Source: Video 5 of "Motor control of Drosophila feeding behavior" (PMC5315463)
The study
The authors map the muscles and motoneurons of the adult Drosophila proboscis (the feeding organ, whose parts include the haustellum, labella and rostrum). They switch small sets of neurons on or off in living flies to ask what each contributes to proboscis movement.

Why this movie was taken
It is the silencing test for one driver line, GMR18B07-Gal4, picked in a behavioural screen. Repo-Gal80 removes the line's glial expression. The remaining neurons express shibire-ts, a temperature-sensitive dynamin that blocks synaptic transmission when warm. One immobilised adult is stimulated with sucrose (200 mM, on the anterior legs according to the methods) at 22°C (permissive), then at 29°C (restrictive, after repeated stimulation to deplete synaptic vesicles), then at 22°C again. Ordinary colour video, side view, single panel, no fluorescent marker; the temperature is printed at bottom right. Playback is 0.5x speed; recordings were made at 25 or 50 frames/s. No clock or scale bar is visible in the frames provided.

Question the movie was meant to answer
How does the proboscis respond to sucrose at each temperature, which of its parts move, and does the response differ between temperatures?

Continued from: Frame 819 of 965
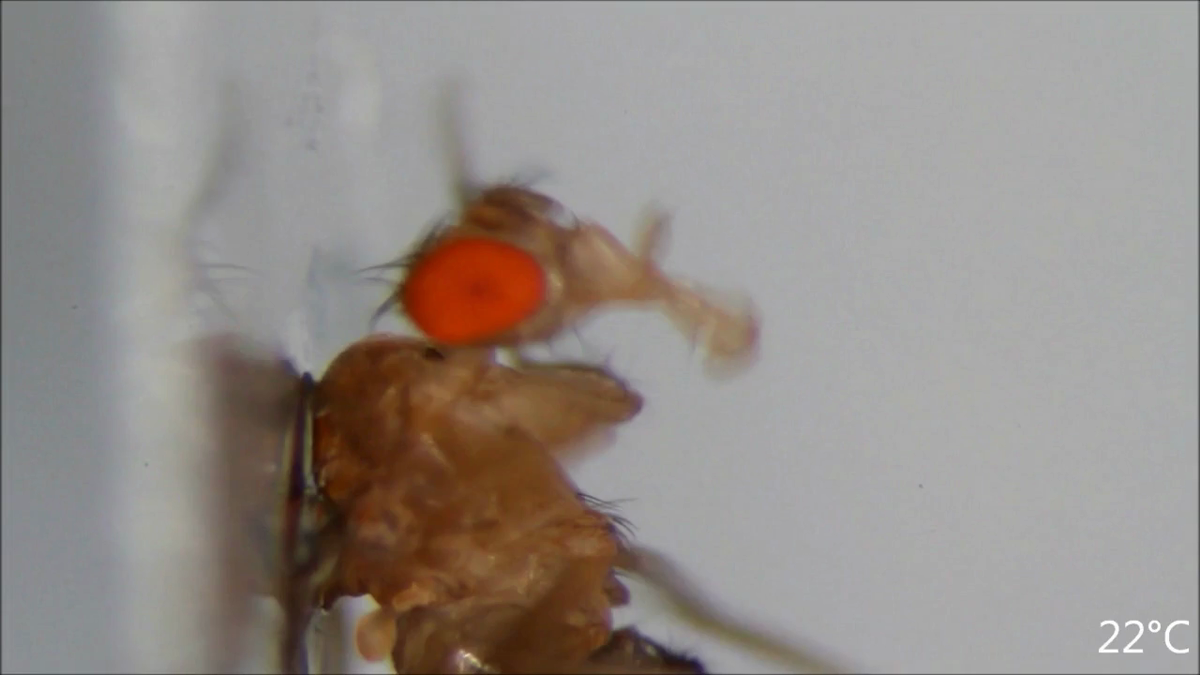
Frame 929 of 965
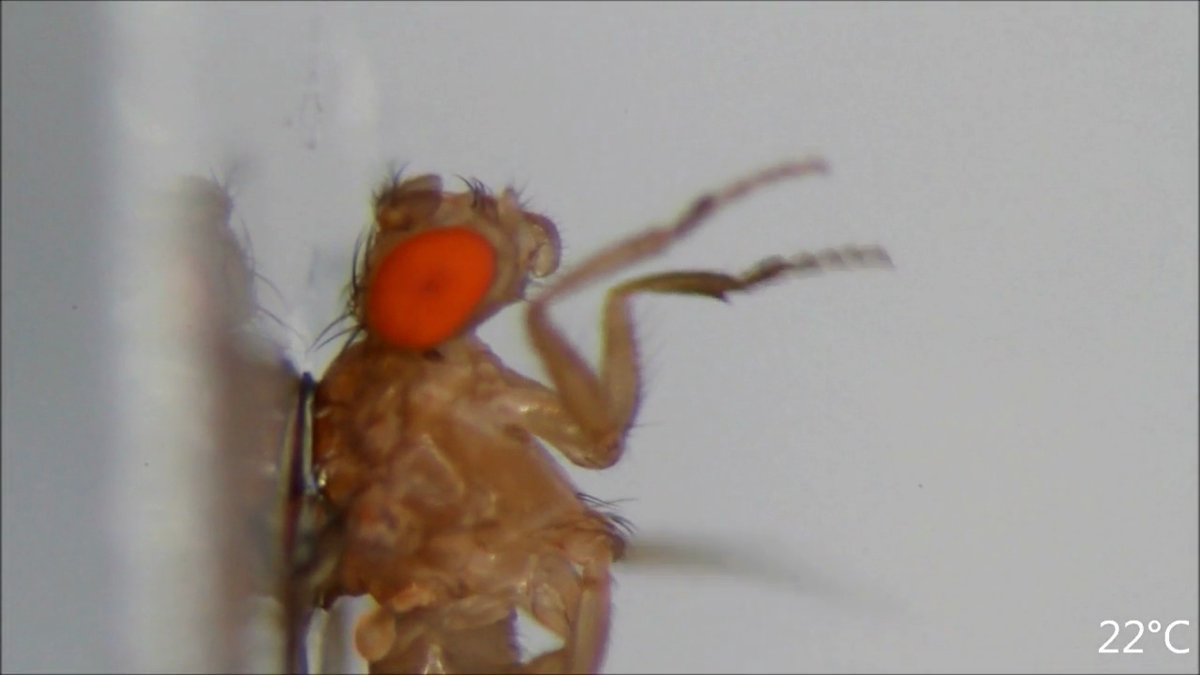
The feeding circuit repeats its recovered reach and then folds the proboscis away in stages. The haustellum, straight at first, flexes up in front of the face and straightens once more, almost in line with the rostrum, with the labella at the tip. It then flexes upward beside the palp while the rostrum is still protracted, and only afterwards does the rostrum draw back, so that both tuck beneath the face and stay there. Falling drive to the extensors, with haustellum flexor and then rostrum retractor muscles or passive recoil, probably produces this sequence.

The intermediate posture, rostrum out, palp clear and haustellum folded up, is the opposite of the short pushes at 29°C, when the palp stayed down and a hooked tip poked out from a tucked rostrum. The two joints can thus be separated in either direction, and the contrast supports loss of rostrum protraction, rather than of haustellum extension alone, when GMR18B07 neurons are silenced.

The forelegs sweep over the head during folding, then settle into a nearly still forward posture while a leg farther back keeps moving. With no wick in view, foreleg quieting does not require a foothold, so my tarsal-load explanation is incomplete.

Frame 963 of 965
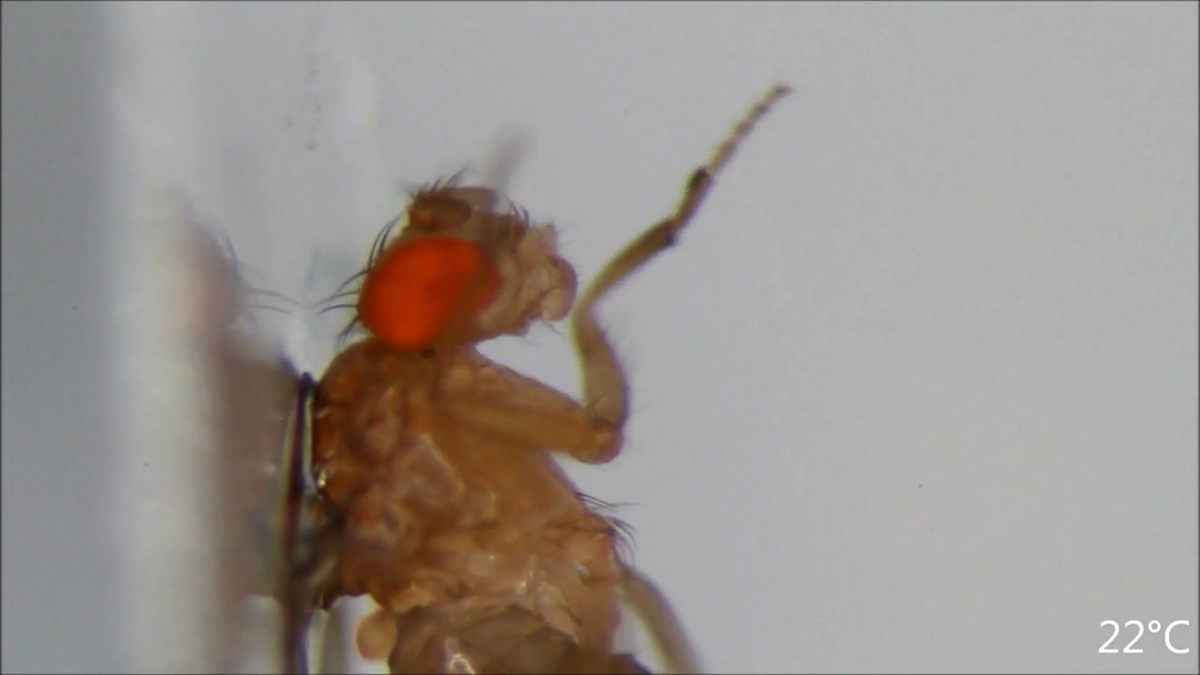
The fly's feeding circuit stays at rest at 22°C while its leg motor system restarts. Both forelegs break their held posture and sweep upward with no wick in view, then act separately: one straightens and slows into a raised, bent-kneed hold, while the other's smeared distal part moves back from the face across the front of the eye. The head also turns slightly, so this could be attempted eye grooming, though unsupported searching is possible. Thoracic motoneurons are probably being driven leg by leg.

The abdomen swings slightly outward at the end with no rostrum or haustellum projecting, which further separates abdominal bending from the proboscis pushes seen at 29°C.

Overall, this fly extended fully at 22°C, made only short, hooked pushes without swinging out the rostrum at 29°C, and extended fully again on cooling. That reversibility supports a role for GMR18B07 neurons in rostrum protraction, and the line is known to label the motoneuron of the rostrum protractor, along with several others [PMC7316511]. One fly without a matched heat control cannot show which of the labelled cells is responsible. Labellar spreading was never resolved.

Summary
Leg taste neurons report sugar to the brain, which drives separate motoneurons that swing the rostrum forward, straighten the haustellum and move the labella. Retractor muscles or recoil then fold the organ.

- 22°C (to frame 297): The fly flails its legs, and its tarsi apparently meet the wick by frame 173. As the wick withdraws the proboscis makes two full reaches and folds (173–283).
- 29°C (299–623): GMR18B07 neurons should be silenced. After a delay, the distal proboscis pushes out about eight times (351–497), but only as a short, hooked tip. The maxillary palp, which rides on the rostrum, never lifts, so the rostrum does not swing out. The mouthparts nearly fold as the wick leaves (503–509), push once more, then fold by frame 619.
- 22°C again (from about 627): The forelegs hold the wick (669–705). After withdrawal the rostrum swings out first, then the haustellum straightens (709–819). The haustellum flexes and re-extends several times before a staged folding (819–929).

Strong leg movements at both temperatures argue against general paralysis. Frame numbers are used because no clock is visible.

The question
The movie answers most of it. At 22°C the rostrum protracts, the palp clears the face and the haustellum straightens, to about two eye lengths from the centre of the eye. At 29°C the fly still responds, but the rostrum does not protract; the haustellum and labella probably move part way, reaching about 1.3 eye lengths, against just under one at rest. Full extension returns on cooling. The response therefore differs reversibly, fitting a need for GMR18B07 output in rostrum protraction. Other evidence agrees. GMR18B07 labels the motoneuron of muscle 9, the rostrum protractor, among others [PMC7316511]. Warm activation of the same line in this study's Video 3 swings out the rostrum with the haustellum flexed. In Video 8, flies of another line silenced at 29°C still protract the rostrum but keep the haustellum folded, so warmth alone need not block protraction. Incomplete haustellum extension may be secondary, since silencing muscle 9's motoneuron also stops it [PMC7316511]. Labellar spreading cannot be judged. Head tilt and the side view leave joint angles uncertain, sugar contact is not always clear, and one fly without a matched heat control cannot exclude temperature or motivation, or say which labelled cells matter.

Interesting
1. Repeated incomplete pushes at 29°C (351–497). The pushes keep the same size and come with a nod of the head. The feeding command may be renewed when the rostrum fails to protract, perhaps because position feedback or food reward is missing. Repetition is clear; the cause is a guess. Count pushes in silenced flies and heated controls, then block proboscis mechanosensory neurons.

2. Full reaches came with or after wick withdrawal in both 22°C trials. Residual sugar may sustain the command, or holding the wick may delay extension. The order is seen twice, but the wild-type fly in Video 1 began extending while still touching its wick, and spontaneous reaches remain possible. Compare sugar, water and dry wicks with timed withdrawal, rinsing the tarsi in some trials.

3. Foreleg flailing stopped during wick hold and resumed on its loss (461–503, 669–709). Tarsal load or touch may suppress searching. Confidence is moderate, because the forelegs also became quiet without a wick (819–929). Offer an unsweetened foothold and silence leg mechanosensory neurons, including load-sensing campaniform sensilla.

